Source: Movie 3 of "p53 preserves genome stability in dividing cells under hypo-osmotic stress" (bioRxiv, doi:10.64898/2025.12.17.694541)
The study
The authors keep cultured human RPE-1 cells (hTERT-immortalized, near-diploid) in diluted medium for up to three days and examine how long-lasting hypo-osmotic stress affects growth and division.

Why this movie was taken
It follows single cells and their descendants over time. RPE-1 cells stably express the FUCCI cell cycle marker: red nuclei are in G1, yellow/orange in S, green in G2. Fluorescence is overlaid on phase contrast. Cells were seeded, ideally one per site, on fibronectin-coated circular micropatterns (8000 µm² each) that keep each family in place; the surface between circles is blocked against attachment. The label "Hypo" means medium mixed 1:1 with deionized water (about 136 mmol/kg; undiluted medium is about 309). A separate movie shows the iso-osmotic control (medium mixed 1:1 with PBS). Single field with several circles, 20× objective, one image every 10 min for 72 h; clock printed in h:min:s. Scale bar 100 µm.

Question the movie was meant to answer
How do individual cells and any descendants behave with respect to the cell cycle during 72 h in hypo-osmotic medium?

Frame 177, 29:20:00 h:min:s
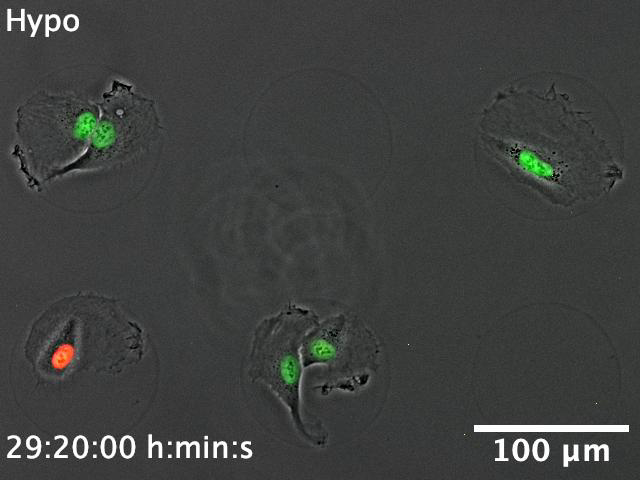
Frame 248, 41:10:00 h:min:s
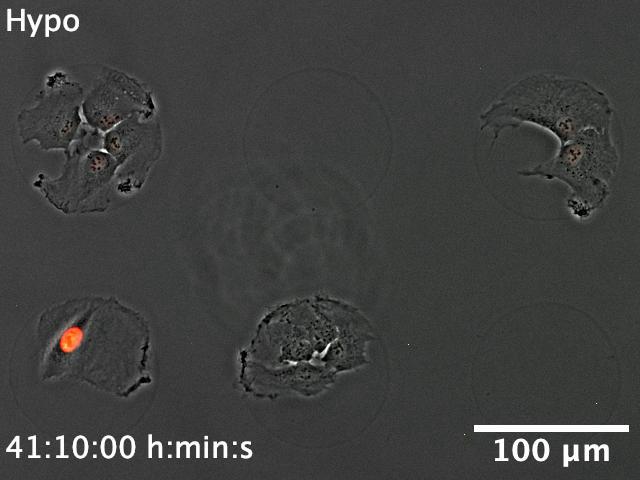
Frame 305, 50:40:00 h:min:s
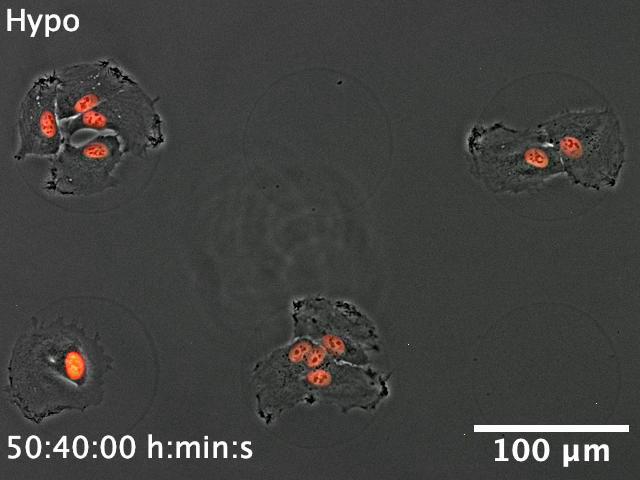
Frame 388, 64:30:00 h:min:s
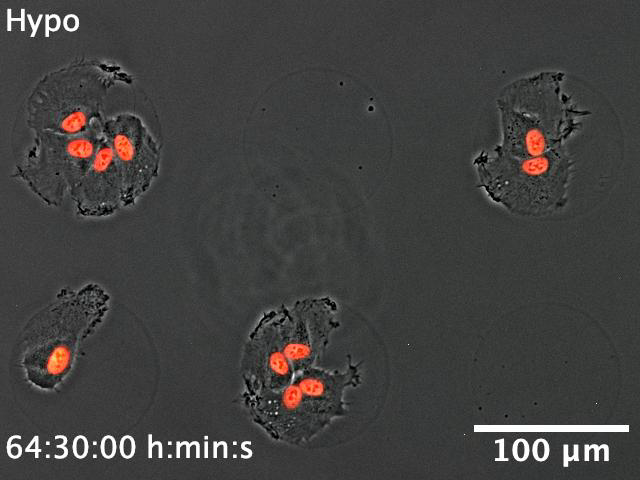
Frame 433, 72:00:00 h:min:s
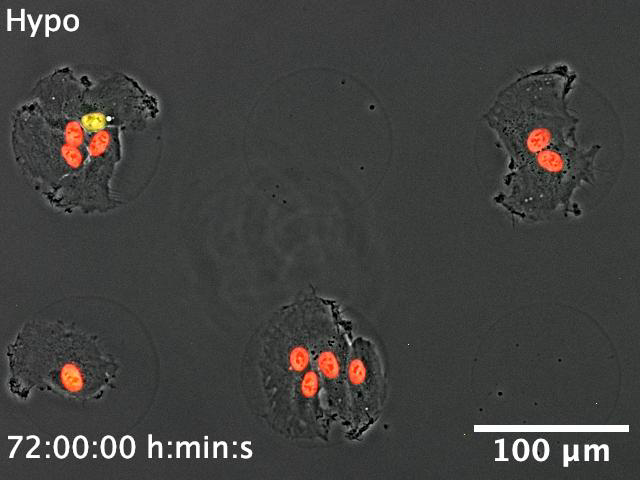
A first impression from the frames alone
G1 lengthens sharply in the second generation born under stress. Seen: first-generation daughters add geminin 14 to 15.5 h after birth. Nine of ten second-generation cells are still Cdt1-positive at 35 to 37 h of age. The founder's two daughters show the same delay as the quartets although only two cells share that island, which argues against crowding as the main cause. Inference: stress history may build up across a division, for example as inherited p21 or p53 activity, slow growth or damage. A response set by time in medium rather than by generation would look the same here.

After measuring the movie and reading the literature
Cells born late in dilute medium stop dividing
In one movie of human cells in diluted medium, all 4 cells born in the first ten hours divided again after a slow start, but 9 of 10 cells born at 35 to 37 hours stayed in G1 to the end, including 2 of 2 that came from a first division, and the source paper already reports this arrest.

The test that would decide the cause cannot be run here: time in medium and the mother's cell-cycle phase at exposure change together, and the movie shows neither p53 nor p21.

What is seen is clear. Two founders already in G2 when imaging began divided at 7:40 and 9:30. All four daughters switched on geminin at about 14 to 16.5 h of age and divided again at 36 to 37 h. Ten Iso daughters took about 5 to 11 h, so the early-born hypo cells are already slow. Of ten hypo cells born at 35 to 37 h, one switched on geminin at about 31 h; nine were red and geminin-low to the end. The same measure catches the late entrant, so the flat traces count. Follow-up of 35 to 37 h cannot tell a very long G1 from permanent arrest.

The first reader's framing needs a correction. The right-hand pair is not second generation: its mother was in G1 at time 0 and divided once, at 35 h. The pair therefore belongs with the four cells that cycled, and shows that two divisions are not needed for arrest. This rests on one family; Movie 5 adds a founder that divided near 30 h and whose two daughters never divided, without a G1 marker. The red probe is SLBP-based, not Cdt1.

Crowding is unlikely: in 5 of 5 Iso islands four-cell families switched on geminin within 6 to 12 h. Mitoses of about 40 to 60 min were no shorter in founders whose daughters cycled. Iso matches nutrients and imaging.

The paper reports this arrest, by generation, in Fig 2D-E, and attributes it to p53 concentrated in small daughter nuclei. At 13 h the arrested Gen 2 nuclei (119 um2) were like the cycling ones (127 and 117). Against that, the upper-left Gen 3 nuclei (111) were smaller than their cycling mothers at every threshold, and area tracks volume weakly in Hypo. The size model is not tested here.

Left over is a lead: Gen 2 fate may follow the founder's phase at exposure. The paper's bars, about 38% founders in S/G2 and 40% of Gen 2 divided, would fit, and the late rise of the population p53 reporter (Supp Fig 5G) fits time in medium equally. Glucose removal in this cell line shows the mother-phase rule through inherited p21 (PMC10359942). As written, the finding is already in the source paper.

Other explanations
1. Division count alone: 2 of 2 right-pair cells arrest after one division, so two divisions are not needed; but an added effect of generation stays open (Fig 2E). 15%.
2. Clock time in medium against mother's exposure through G1: not separable here, about even.
3. Small nuclei concentrate p53 (the paper's model): fits Hypo against Iso. It does not clearly separate cyclers from arresters here: at three thresholds the arrested Gen 2 pair lies between or beside the two cycling pairs. Against my reading: the upper-left Gen 3 cells are about 11 to 15% smaller than their cycling mothers at the same age, at every threshold. Also area follows volume weakly in Hypo (r = 0.46, Supp Fig 5B), so this cannot test the model. The one late entrant was not larger than its red sisters (147 against 154 um2, detections of 1 against 3 cells).
4. Crowding: Iso quartets switch on geminin by 6 to 12 h in 5 of 5 islands (later points in two islands include newborn granddaughters), and the hypo two-cell island arrests. 5%.
5. Mitotic stopwatch: mitoses about 40 to 60 min at 10 min sampling in 3 founders, including the 2 whose daughters cycled. Paper rejects it, while citing that moderate delays can add up over generations. 5%.
6. Nutrient loss or light damage: Iso is matched and keeps dividing; a hypo-specific sensitivity is not excluded. 5%.
7. Display or bleaching: a late geminin rise is seen in the same field. 2%.

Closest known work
Source preprint (opened): same movie, same arrest, by generation, with mechanism.
PMC10359942 (opened, passages) is the nearest other paper: hTERT-RPE1 after glucose removal; mothers first exposed in S give daughters with equal choice, mothers exposed in G1 give mostly quiescent daughters, through p53 and inherited p21. Same cell line and same dependence on mother's phase; differs in stress and in following one daughter generation. Left as new: only whether that rule holds under hypo-osmotic stress, for which this movie offers one discriminating family.
PMC11821534 (opened, passages): mitosis beyond 60 to 90 min gives p53-dependent G1 arrest in RPE-1; mitoses here are shorter.
PMC5364389 (abstract only): mother S-phase damage raises p21 in daughter G1.

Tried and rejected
Geminin threshold 15: false early crossing from leftover geminin in one island; used 20 and 25. Fixed-intensity nuclear area grows with reporter brightness; replaced by a fraction of each nucleus's own maximum, repeated at three fractions. My first wording, that nuclear size does not predict arrest, is narrowed: the upper-left family goes partly against it and area is a weak proxy. Lower-left founder's geminin pulse at about 19 to 26 h with red kept and no division is real, a separate event, not pursued. Searches on long hypotonic culture found nothing closer.

